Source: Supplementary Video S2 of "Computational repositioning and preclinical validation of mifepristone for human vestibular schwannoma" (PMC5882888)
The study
The authors use tumour gene expression data to pick approved drugs that might be reused for vestibular schwannoma, a tumour of Schwann cells of the vestibular nerve, and test one, mifepristone (a progesterone and glucocorticoid receptor antagonist), on cultured human cells.

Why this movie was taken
It shows the drug-treated condition; a companion movie (Video S1) shows cells given vehicle only (0.1% DMSO). The cells are HEI-193, an immortalised human schwannoma line from an NF2 patient, in medium with 35 µM mifepristone. Single panel, phase contrast, 10X, IncuCyte S3; no fluorescent marker. The legend says one image every 2 h for 60 h; the printed clock runs from 0d 0h 0m to 2d 9h 35m. Many of the file's 248 frames are repeats (about 33 distinct). Scale bar 400 µm; field 1.75 x 1.29 mm. Cells were treated 24-36 h after seeding; whether clock zero is the moment of drug addition is not stated.

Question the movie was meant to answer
What do the shape, number and behaviour of HEI-193 cells do over about two and a half days in mifepristone?

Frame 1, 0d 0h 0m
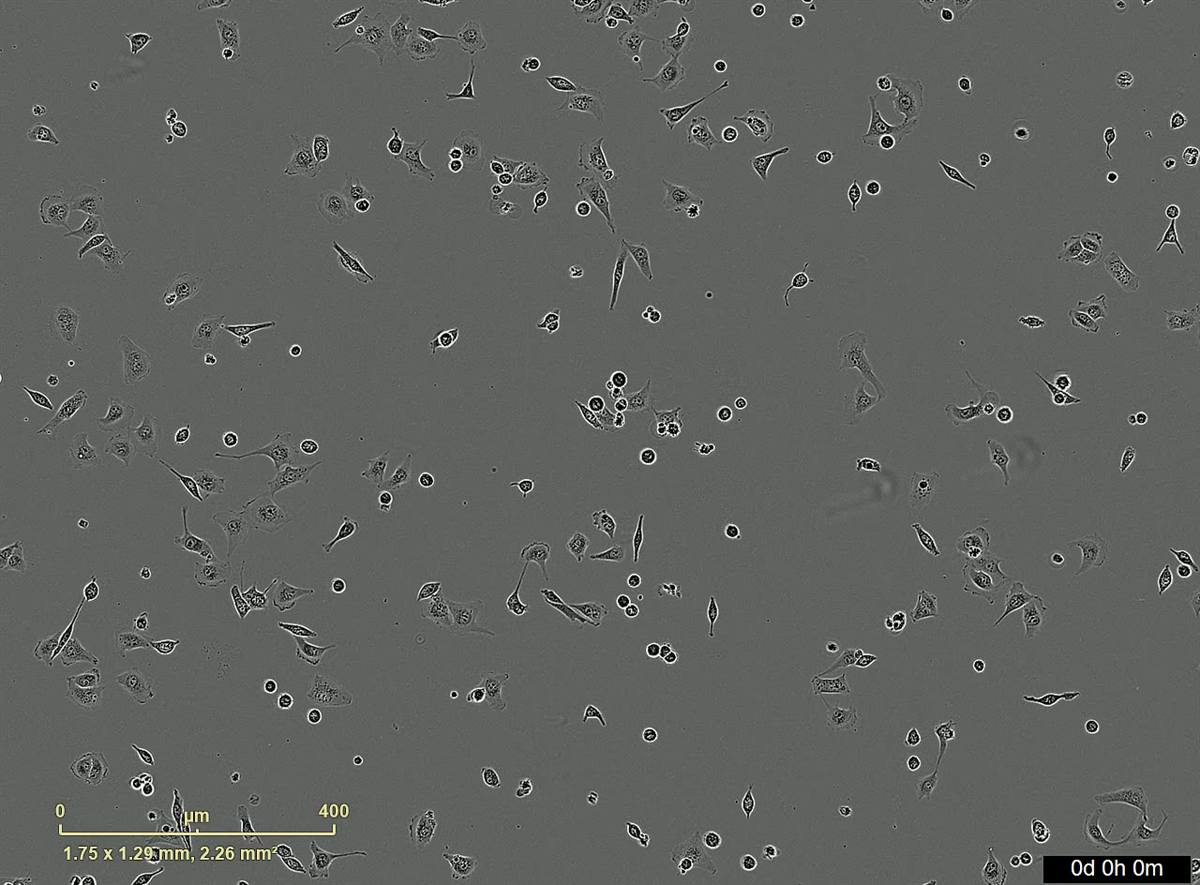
These are human schwannoma cells, descended from Schwann cells, the glia that normally ensheathe axons. The HEI-193 line comes from an NF2 patient and is known to have been immortalised with papillomavirus E6/E7, which disable p53 and Rb. NF2 encodes merlin, which in normal cells links contacts and cortical actin to growth restraint, partly through Hippo and Rac/PAK signalling. In culture such cells grip the substrate through integrin adhesions, extend processes, crawl, and round up briefly to divide. Mifepristone blocks progesterone and glucocorticoid receptors at nanomolar levels, so effects at 35 µM may well involve other targets. The experiment asks whether cells stay attached, spread and multiply under it.

The population is now sparse, with ample free substrate, so crowding should not limit growth. Many cells are well anchored: some are flat and polygonal with ruffled or spiky margins and visible nuclei, others are bipolar spindles with long processes. Many more are round and refractile, hence poorly spread. These are too numerous to be all mitotic; some probably never attached firmly, and a few lobed, blebbed ones look like dying cells. Since time zero may not be drug addition, this rounding cannot yet be ascribed to mifepristone.

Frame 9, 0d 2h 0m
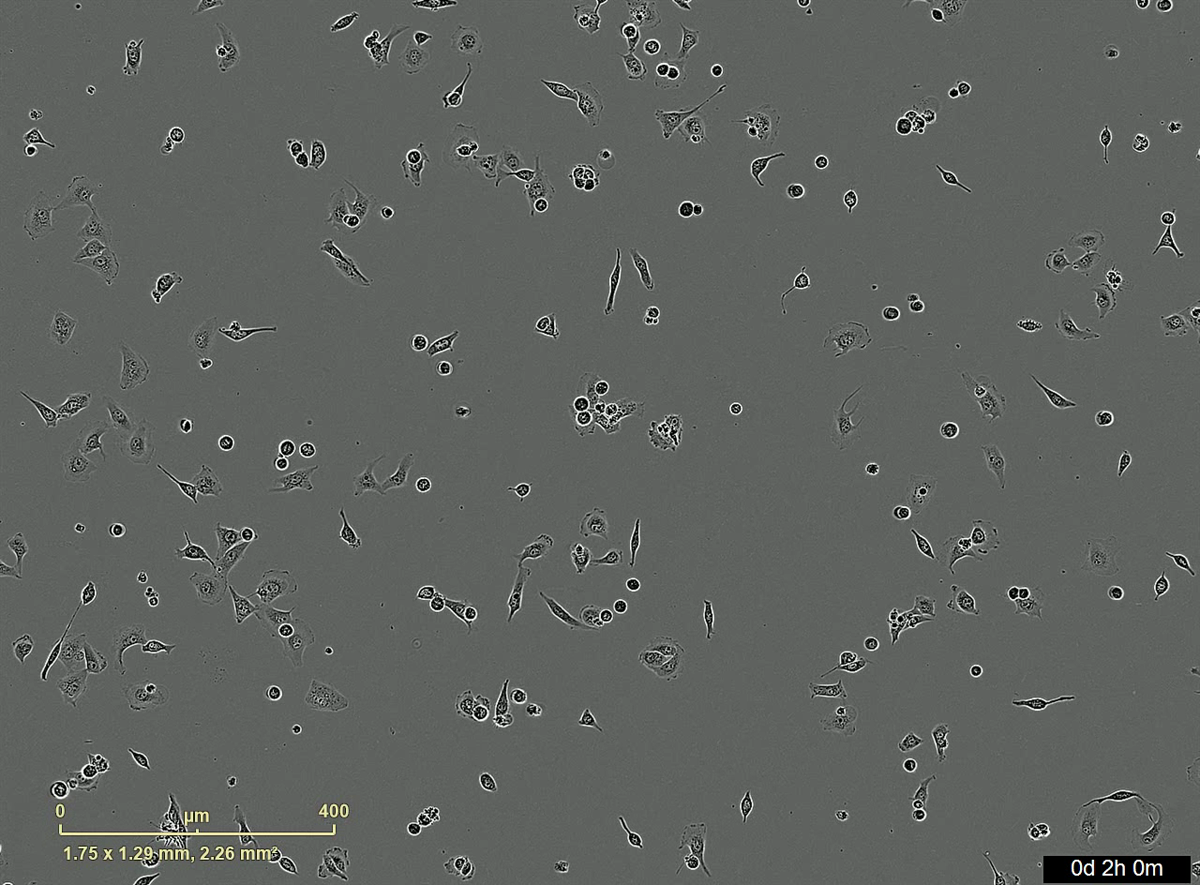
The anchored schwannoma cells are still motile after two hours, so their adhesion and actin machinery is working at this point. Flat cells have changed outline and shifted, many by about a cell length, which implies cycles of front protrusion and rear release. In one loose chain a cell has lost its long process and neighbours have regrouped into new contacts, while several isolated spindles have barely moved.

The round cells are a mixed population. Many have changed place or now sit on or beside flat cells, as expected if they are loosely held and carried by the medium. One tight group of round cells appears to have been replaced by flattened, nucleated cells, suggesting that some can spread, perhaps after division. Elsewhere, clumps look more lobed and bubbly; rounded cells starting to spread and cells blebbing towards death look alike at this stage, so I leave their fate open. No population-wide retraction is visible, so any drug effect is not yet distinguishable.

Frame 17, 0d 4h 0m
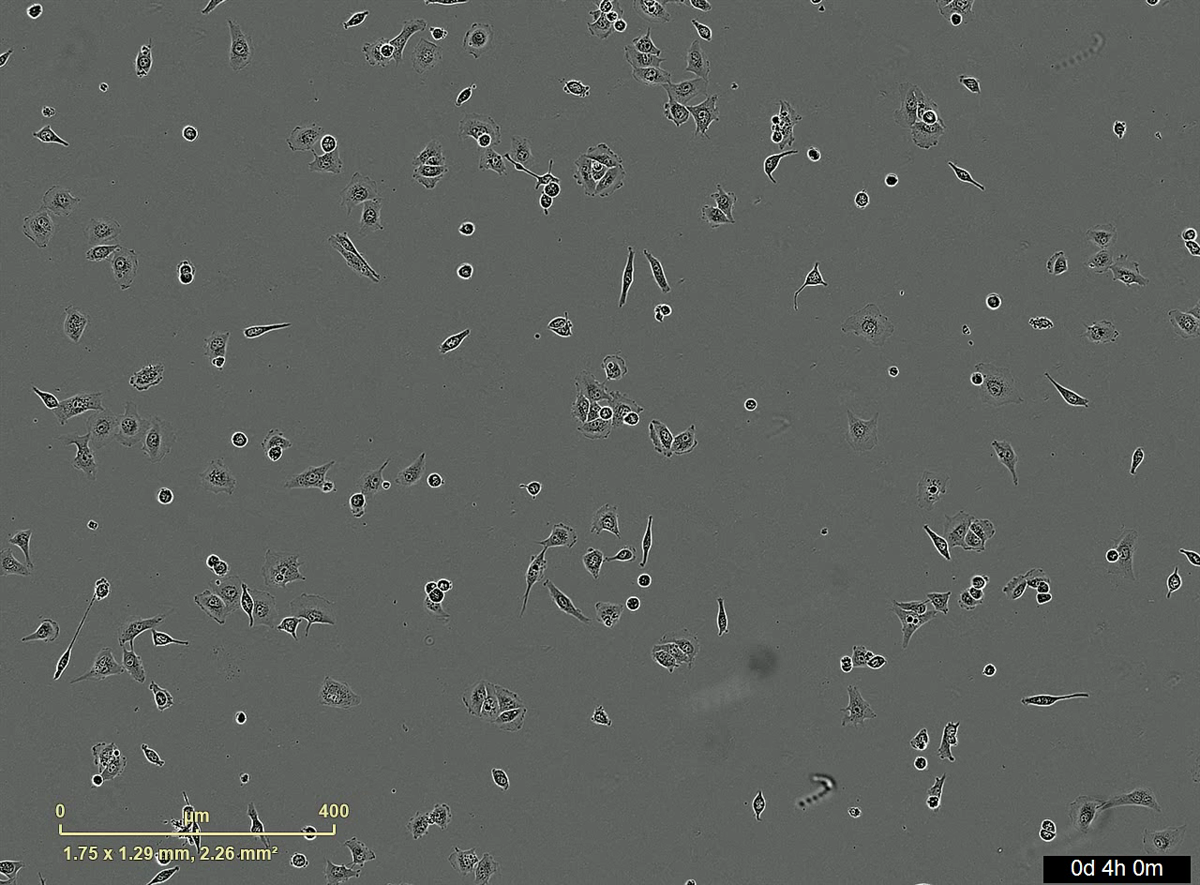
The schwannoma cells are spreading more than they are retracting, so at this stage they can still build adhesions and push out actin-rich margins. The bubbly clump beside the central cluster has become two flat, nucleated cells, and several compact groups of round cells have given way to rosettes of flat cells pressed edge to edge. At least that lobed clump was probably attaching cells, not dying ones.

Integrin engagement and Rac-driven protrusion would probably flatten cells this way. Some may be daughters respreading after division, but two-hour gaps hide mitosis, and round cells drifting off could also have uncovered flat cells beneath.

Already anchored cells keep remodelling: one has withdrawn its long hooked process and become compact and star-shaped, whereas many spindles keep their shape and place relative to neighbours. Single round cells persist, so not all are attaching. No general drug-induced detachment is visible yet.

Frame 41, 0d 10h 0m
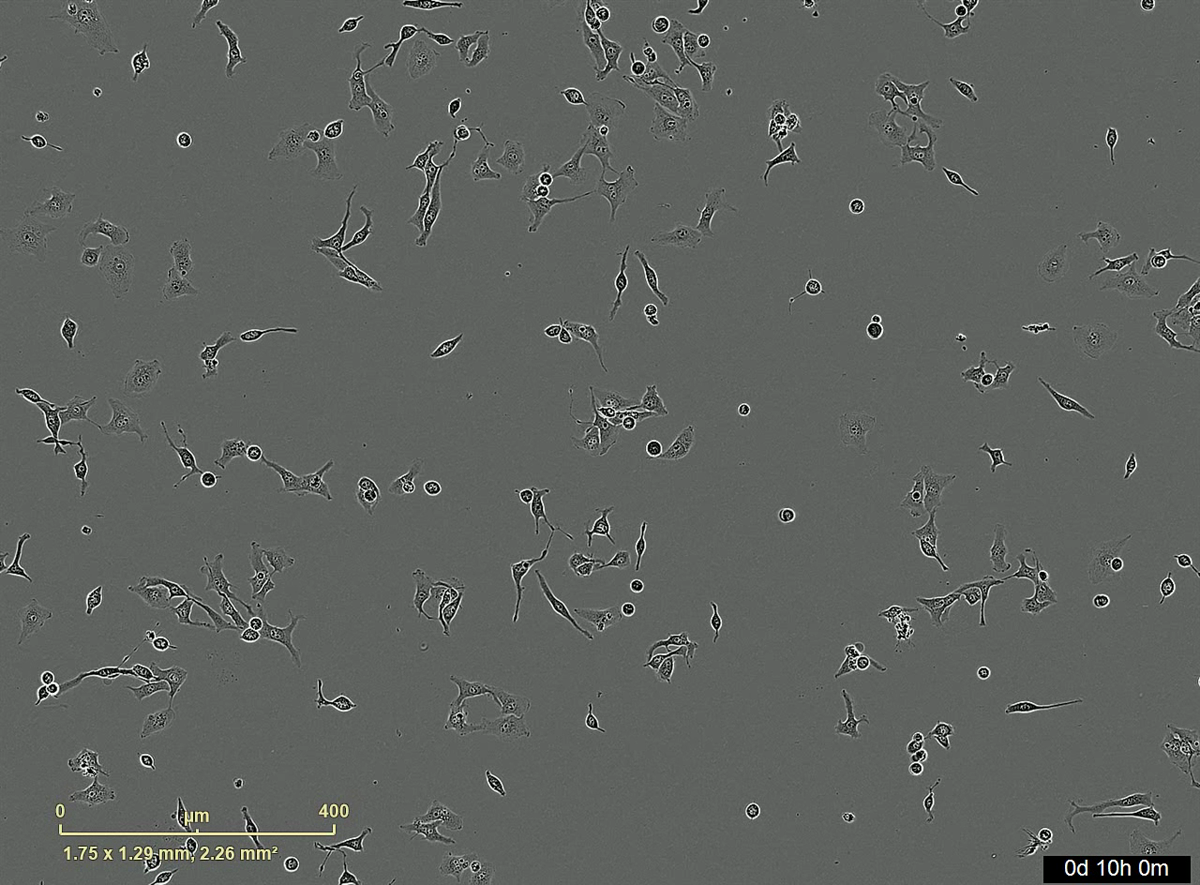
The schwannoma cells are shifting from flat spreading to elongation, so the spreading trend I described at four hours has not lasted. Rosettes have loosened, and many polygonal cells now have narrow bodies, concave edges and long processes that link them into chains. Such shapes suggest rear and side retraction under Rho-driven actomyosin tension, with adhesions holding at the tips. The change came progressively, and the cells kept travelling and meeting new neighbours.

One isolated flat cell first bent, then drew into a compact body with one process, so neighbours are not needed for retraction. Other isolated cells remain flat, and many spindles have hardly moved, so the response is uneven.

Among the chains, an elongated group became a bright round pair and then flat cells within four hours, probably a division. Elsewhere a newly lobed, refractile clump could be dying or merely rounded cells. The vehicle-treated cells start from the same cover, about 17% of the field, but by 10 h have broadened to about 22%, while these stay near 18%. That early parting points to mifepristone rather than ordinary Schwann-like elongation, though one field of each is compared.

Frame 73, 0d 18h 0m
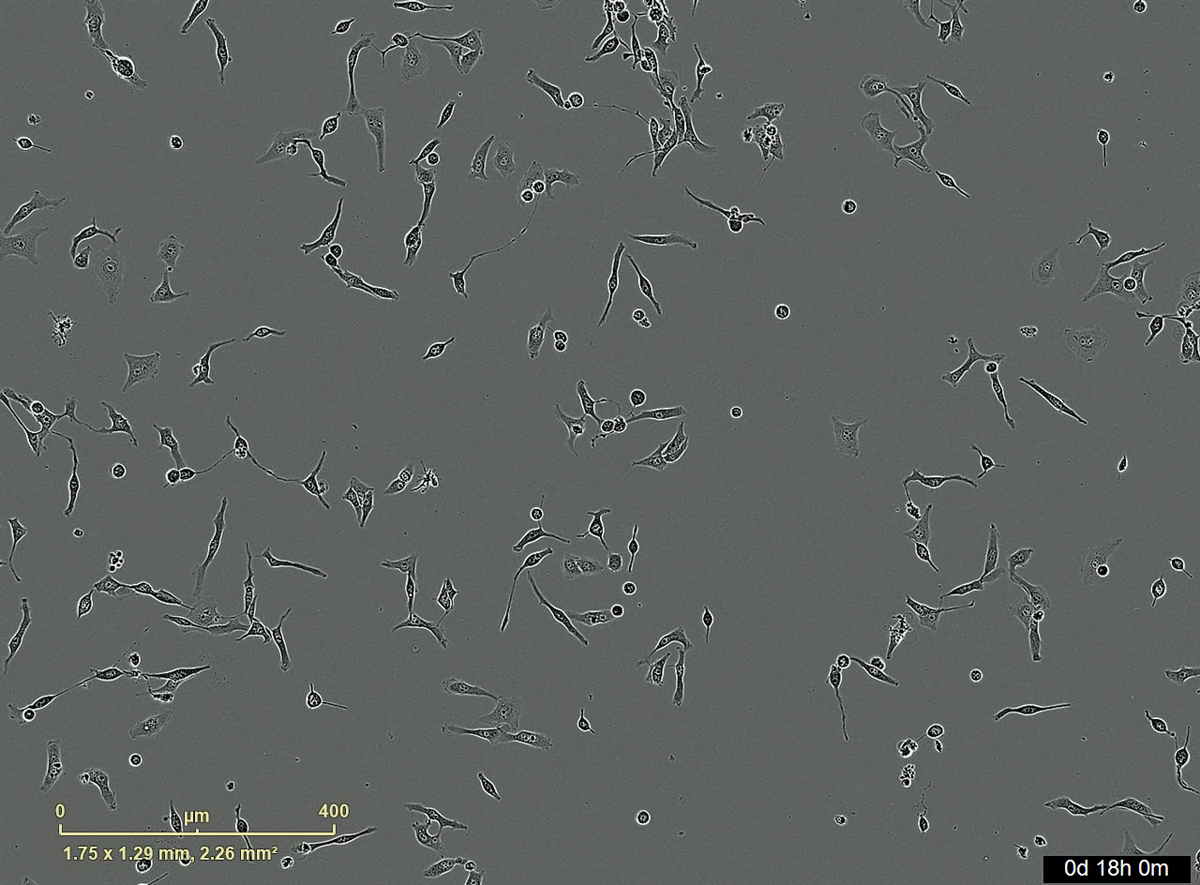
The schwannoma cells are pulling further into spindles while still crawling, so the elongation seen at ten hours is deepening. The lower-left cluster thinned into separate, narrow cells, and neighbours that moved apart stayed joined by fine strands, one spanning several cell lengths. Probably the cell bodies contract and move while tip adhesions hold, drawing out retraction fibres or processes. A compact lobed pair nearby opened into angular, spread cells by about 14 h, so adhesion has not failed generally, and several isolated cells remain flat. Vehicle-treated cells stay broad and polygonal over the same hours, so the spindles are probably a response to mifepristone. Other cancer lines, glioma included, also turn thin and spindle-like at growth-arresting doses of 20-30 µM (PMC3562154).

Death is now more convincing. A small spindle rounded by 14 h, then broke into a spiky, lobed cluster between 16 and 18 h; a long-persisting round cell changed similarly. Rounding followed by abrupt fragmentation suggests apoptosis, though without a caspase or membrane marker another death route is possible. Such losses are scattered, and similar remnants lie among the vehicle cells, so they need not be the drug's doing. I see no clear population growth.

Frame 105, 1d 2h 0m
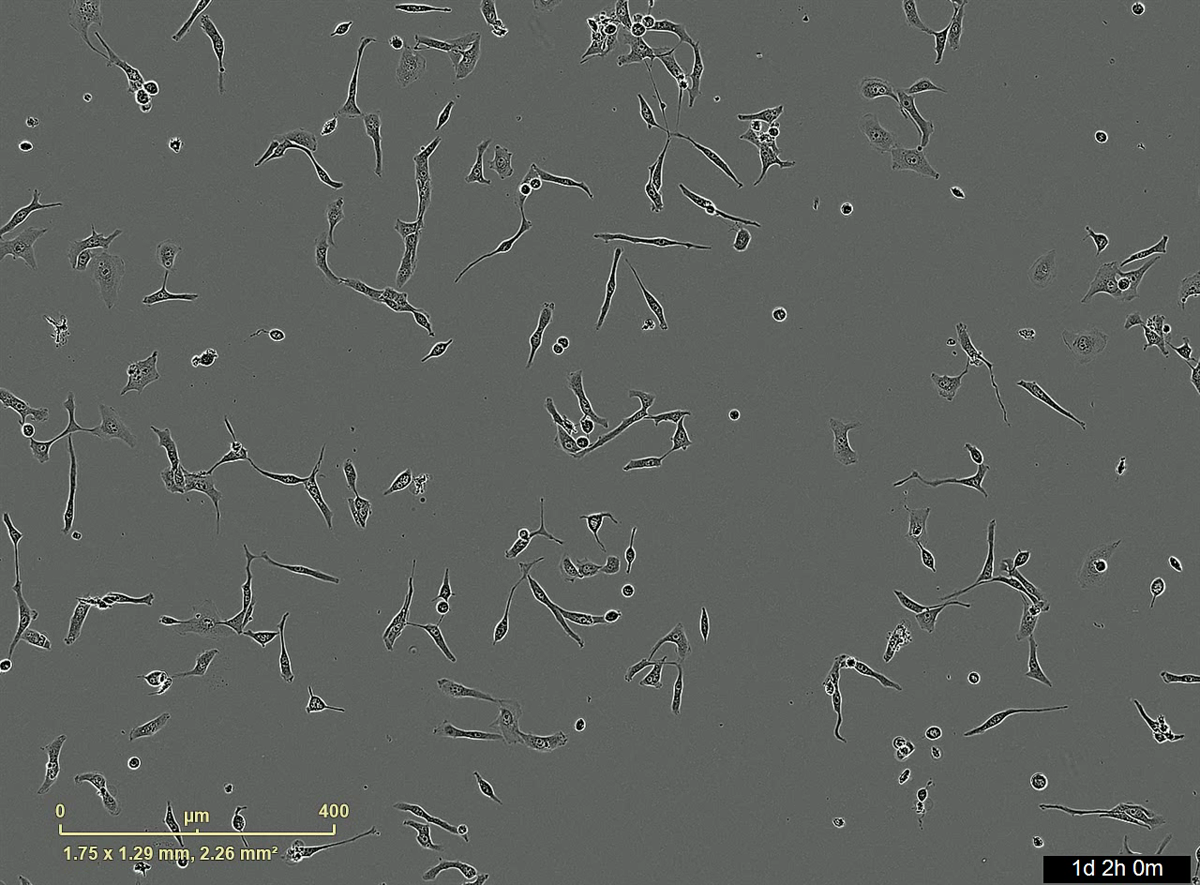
The schwannoma cells are still elongated, but they remain polarised and motile rather than simply shrinking. On the left, an isolated spindle moved up to a neighbouring cluster, kept its rear anchored until about 22 h, then drew in its tail and broadened on contact. That requires working front adhesions and actomyosin-driven rear release. A cell below the upper middle moved its body roughly 90 µm along its long strand toward its neighbour, so my retraction-fibre explanation does not cover every strand: this one behaved like a leading process. Another bridge, in the lower-left chain, broke and its cells separated.

A round pair in the left cluster flattened within two to four hours, either after division or as attaching cells.

Losses continue in scattered cells. One spread cell turned narrow and granular by 22 h, then became a lobed, refractile ball, probably dying. Older spiky remnants stay stuck in place. Gains and losses leave no obvious net growth: the cells still cover about 19% of the field, against 17% at the start, whereas vehicle-treated cells have doubled their cover to about 34%. Mifepristone has therefore probably already checked both spreading and multiplication.

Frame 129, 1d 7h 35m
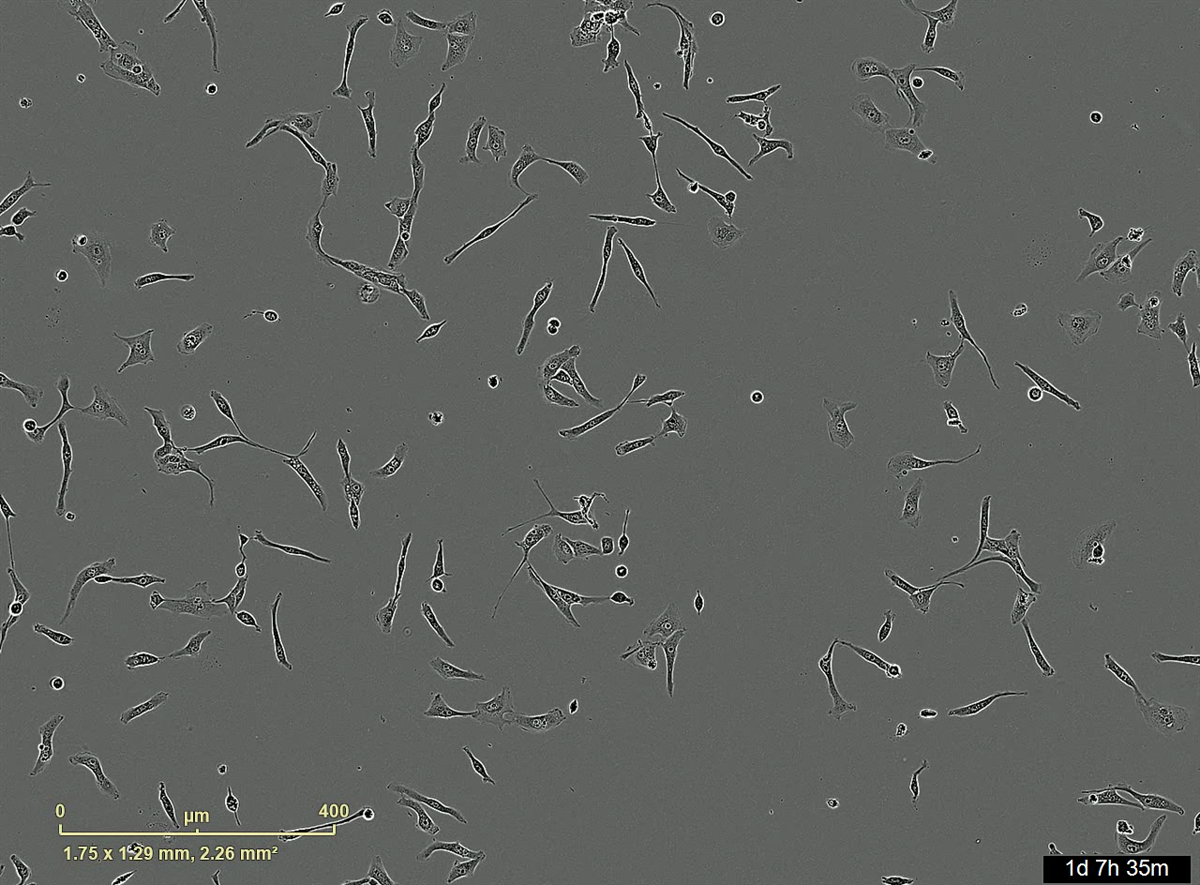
The anchored schwannoma cells persist while loosely held cells and remnants are suddenly swept about, which looks more like mechanical disturbance than a biological change. Remnants that had stayed stuck through 1d 6h, including the granular one at lower right and the spiky one on the left, are gone by 1d 7h 35m, and a small attached spindle now stands where the granular one lay. Loose bodies appear elsewhere too, so part of this is displacement. The clock steps 1 h 35 min instead of two hours, and the vehicle-treated well shows the same step and the same burst of loss, so both wells were probably handled together. This was not the start of treatment, because the vehicle cells had already spread over about twice the area of these elongated ones.

Before that step, death continued: a triangular central cell broke into a lobed ball by 4 h, and a spindle touching a flat cell rounded, then turned spiky by 6 h. At right, a flat cell rounded and then left only a speckled footprint, probably adhesion residue. Meanwhile round cells in the central and upper-left clusters gave way to flat, nucleated cells, so spreading still works.

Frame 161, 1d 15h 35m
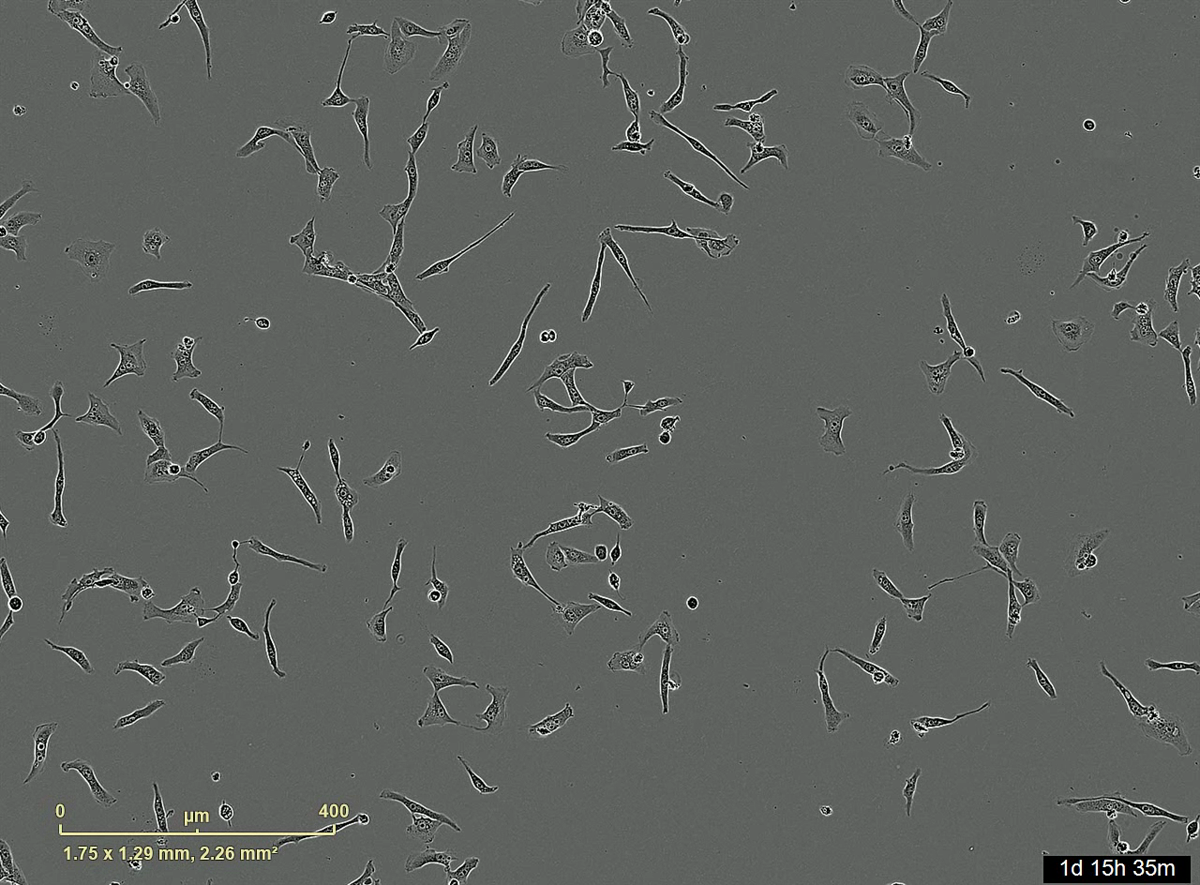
The anchored schwannoma cells still trade contacts, with no general rounding or detachment, but they now shift less between images than during the first day. Adhesion therefore outlasts a gradual loss of movement. A spindle above the central cluster lengthened onto a flat neighbour by 11 h 35 min and kept that contact, probably by front protrusion and new adhesion. Below it, separate cells joined into a branched group, while the upper-left chain parted, so linking and breaking roughly balance.

One star-shaped cell beside that group rounded between 9 h 35 min and 11 h 35 min, stayed round at 13 h 35 min, then became a small round and lobed pair. The large, smooth sphere looks like mitotic rounding, so a slow division is likely, though death is possible; if division, the daughters have yet to spread.

Several loose round cells disappeared between 7 h 35 min and 9 h 35 min, so clearance was not confined to the earlier step, and handling may have followed it. I see no clear net growth: the cells still cover about 19% of the field, while vehicle-treated cells have passed 50%.

